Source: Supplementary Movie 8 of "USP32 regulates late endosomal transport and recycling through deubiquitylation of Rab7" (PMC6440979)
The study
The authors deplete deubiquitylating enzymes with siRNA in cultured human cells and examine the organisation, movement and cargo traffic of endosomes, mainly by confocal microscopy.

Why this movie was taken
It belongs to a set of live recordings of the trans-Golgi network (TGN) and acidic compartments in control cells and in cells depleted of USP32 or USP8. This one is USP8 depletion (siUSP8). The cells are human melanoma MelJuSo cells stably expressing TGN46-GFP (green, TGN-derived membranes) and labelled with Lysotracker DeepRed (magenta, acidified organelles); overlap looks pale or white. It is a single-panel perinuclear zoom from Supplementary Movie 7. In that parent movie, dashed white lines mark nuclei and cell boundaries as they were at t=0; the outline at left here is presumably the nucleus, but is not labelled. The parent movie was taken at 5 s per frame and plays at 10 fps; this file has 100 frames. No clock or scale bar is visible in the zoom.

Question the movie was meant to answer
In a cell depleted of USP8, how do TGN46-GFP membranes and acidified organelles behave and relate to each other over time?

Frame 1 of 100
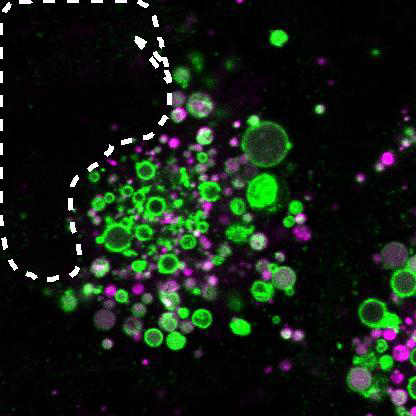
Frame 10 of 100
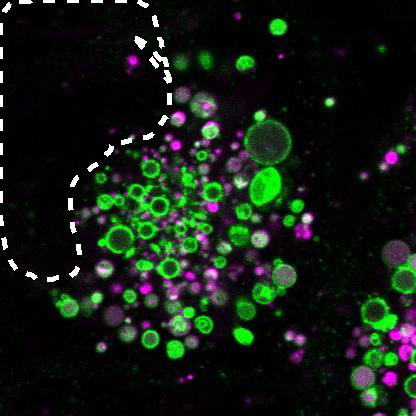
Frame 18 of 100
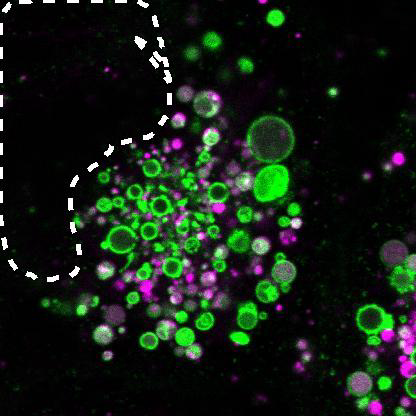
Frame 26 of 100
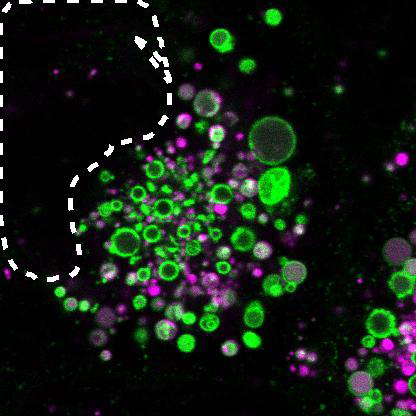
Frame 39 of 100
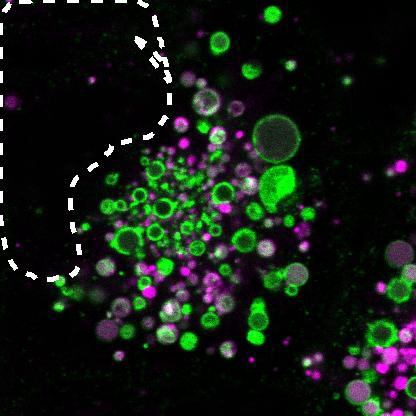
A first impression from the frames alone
A mixed vacuole carries small non-acidic TGN46 satellites for most of the recording; possible arrested recycling buds. In the frames, one or two small, dark-lumened TGN46 rings sit on this vacuole in many sampled frames (for example 1, 15, 37, 57, 68, 80, 91 and 97). They are often on roughly opposite sides, and they ride with the vacuole as other neighbours come and go. They neither visibly merge with it nor leave, although none is obvious at frame 100. Elsewhere in this cell TGN46 vacuoles can fuse and contacts often break, so such durable pairs stand out. TGN46 is known to leave endosomes by tubular or vesicular retrieval. A bud that fills with TGN46 but is never cut off would look like this and would explain TGN46 building up on acidified organelles. That link is inference. Tethered separate vesicles are equally possible.

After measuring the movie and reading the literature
Two vesicles stay stuck to an acidic vacuole
In one cell lacking the enzyme USP8, two small non-acidic vesicles stay attached to one acidic vacuole for most of an eight-minute film, sliding over its surface, and they look more like separate closed vesicles than buds with a wide open neck.

What could not be tested comes first. Nothing here tests membrane continuity, a neck, a tether or the role of USP8. The case is two satellites on one vacuole in one cell, and no independent recording repeats it.

What is seen. A vacuole filled with Lysotracker and TGN46-GFP, at the outer flank of the cluster, carries two smaller TGN46 rings about 1 um across. Rings score above a strict limit in 99/100 frames (top) and 92/100 (bottom), though score alone does not prove identity. The angle between them ranges from about 78 to 163 degrees, so the attachments slide. Both blur in frames 87-89; the bottom returns, while the top becomes an irregular cluster and is uncertain after about 94. The first reader's observation stands with that limit.

What it may mean. The reader offered arrested buds or tethered vesicles as equal options. For closed vesicles: satellite lumens hold little Lysotracker (14-17 against 87-101; background 4-7), and a bright TGN46 wall lies across the contact axis in 57/57 and 53/53 sharp frames. One positive control exists: two touching TGN46 vacuoles keep such a wall until frame 90, and it falls to 0.23 of pole brightness at frame 91 as they fuse. A wide opening would have been seen.

Against: the top satellite's rim is brighter than the vacuole's in all thirds (1.22-1.33), but the bottom's is equal at first (0.99), so a lasting membrane difference holds for one of two. Satellite Lysotracker is above background. The wall is 0.75-0.79 of the summed rims, and my model cannot separate two walls from one. Sharp frames are selected toward complete rings. A thin neck or hemifusion remains possible. I put docked, closed vesicles at about 75%.

Other lasting contacts exist, including pairs of large vacuoles that are not buds, but I chose them by eye and some of nine measured distances grew. One neighbour left this very vacuole. I give no rate. Control cells showed no comparable vacuoles.

In print. The paper says TGN membranes stay stuck on acidified endosomes, with similar findings for USP8; its bud counts concern GFP-Rab7 and USP32. Supplementary Fig. 3 was not opened as an image. The nearest outside paper opened shows, by electron microscopy, vesicles tethered around late endosomes after SNARE loss. What remains new is one live example with evidence against a wide opening: a modest case of a known kind.

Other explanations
(1) Arrested bud joined by a neck below resolution (about 15%). FOR: the source counts unresolved GFP-Rab7 buds after USP32 loss; the bottom satellite's rim matches the vacuole's in the first third; a thin neck is invisible at this resolution. AGAINST: little acid in the lumen and a wall across the axis. A wide neck is unlikely given the fusion control (n=1).

(2) Hemifused or partly fused docking (about 5%). FOR: one wall and two cannot be told apart; the wall is 0.75-0.79 of the summed rims. AGAINST: nothing decisive.

(3) Chance neighbours in a crowd, or different vesicles swapped in (about 5%; higher for the top one after frame 86). FOR: blurred gaps in 86-89, crowding on the left side. AGAINST: free space on the right side and continuity at 5 s sampling in most frames.

(4) Imaging artefact: not supported. Rings are visible in the raw frames and frames are unique. The faint magenta ring around satellites is probably colour bleed (inference).

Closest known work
Nearest outside paper opened: PMC8186482 (passages). VAMP7/VAMP8 knockout HeLa cells accumulate small vesicles tethered around MVBs; CHMP6 depletion gives MVBs tethered to each other and to swollen endolysosomes by about 25 nm filaments. Same: vesicles held on a late endocytic organelle. Differs: electron microscopy, LAMP carriers, other genes. It cites Row et al. 2006 (UBPY/USP8 depletion) among reports of tethers between late endocytic organelles; I did not open Row et al., so what it shows is unverified.

PMC6440979 (source; passages and Figs 3, 8): same movie, TGN membranes 'stuck' on acidified endosomes; no per-contact tracking in what I read.

PMC12143387 (passages): HOPS-dependent 'tethering lock' of autophagosomes and lysosomes after Syntaxin17 loss in Drosophila. Same idea, other organelles and gene.

PMC9274145 (passages): coronin loss stalls endosome buds before fission; closest to the bud reading. Differs: GFP-Rab7 buds in COS-7.

PMC10783432 (passages): USP8 depletion enlarges early endosomes with K63 ubiquitin; no satellites in passages read.

PMC11584181 (not opened; abstract opening): USP8 and Rab5-to-Rab7 switching.

Left as new: a live record of one such contact in a siUSP8 cell, with evidence against a wide opening and sliding contact sites.

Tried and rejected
First tracking of the bottom satellite followed a neighbour; redone with a hand-set bearing window, still off in a few early frames. The forward model did not separate two walls from one shared wall (206 versus 200), only either from a wide neck (82).

Pair distances, all nine: c4 14.6 to 21.9 (grew), 32.5 to 38.1 (not direct neighbours), 17.9 to 16.4; c2 25.1 to 24.6 (one track lost), 30.0 to 45.8 (same lost track), 21.8 to 24.2; siUSP32 24.2 to 24.5, 24.7 to 21.6, 20.4 to 25.9. So some pairs loosened and two rest on a failed track (minimum correlation 0.1). The second mixed vacuole's track fell to 0.26 and is judged by eye. Pairs were chosen because they looked lasting, so they give no frequency.

Magenta is nearly absent from the parent file in frames 82, 86, 89-91, 93, so the parent was not used for Lysotracker values. Contact time in control cells could not be measured.

Withdrawn from my first version: that both satellites stay brighter than the vacuole rim throughout (true for the top only), and that durable contact is a general property of siUSP8 cells (not counted).

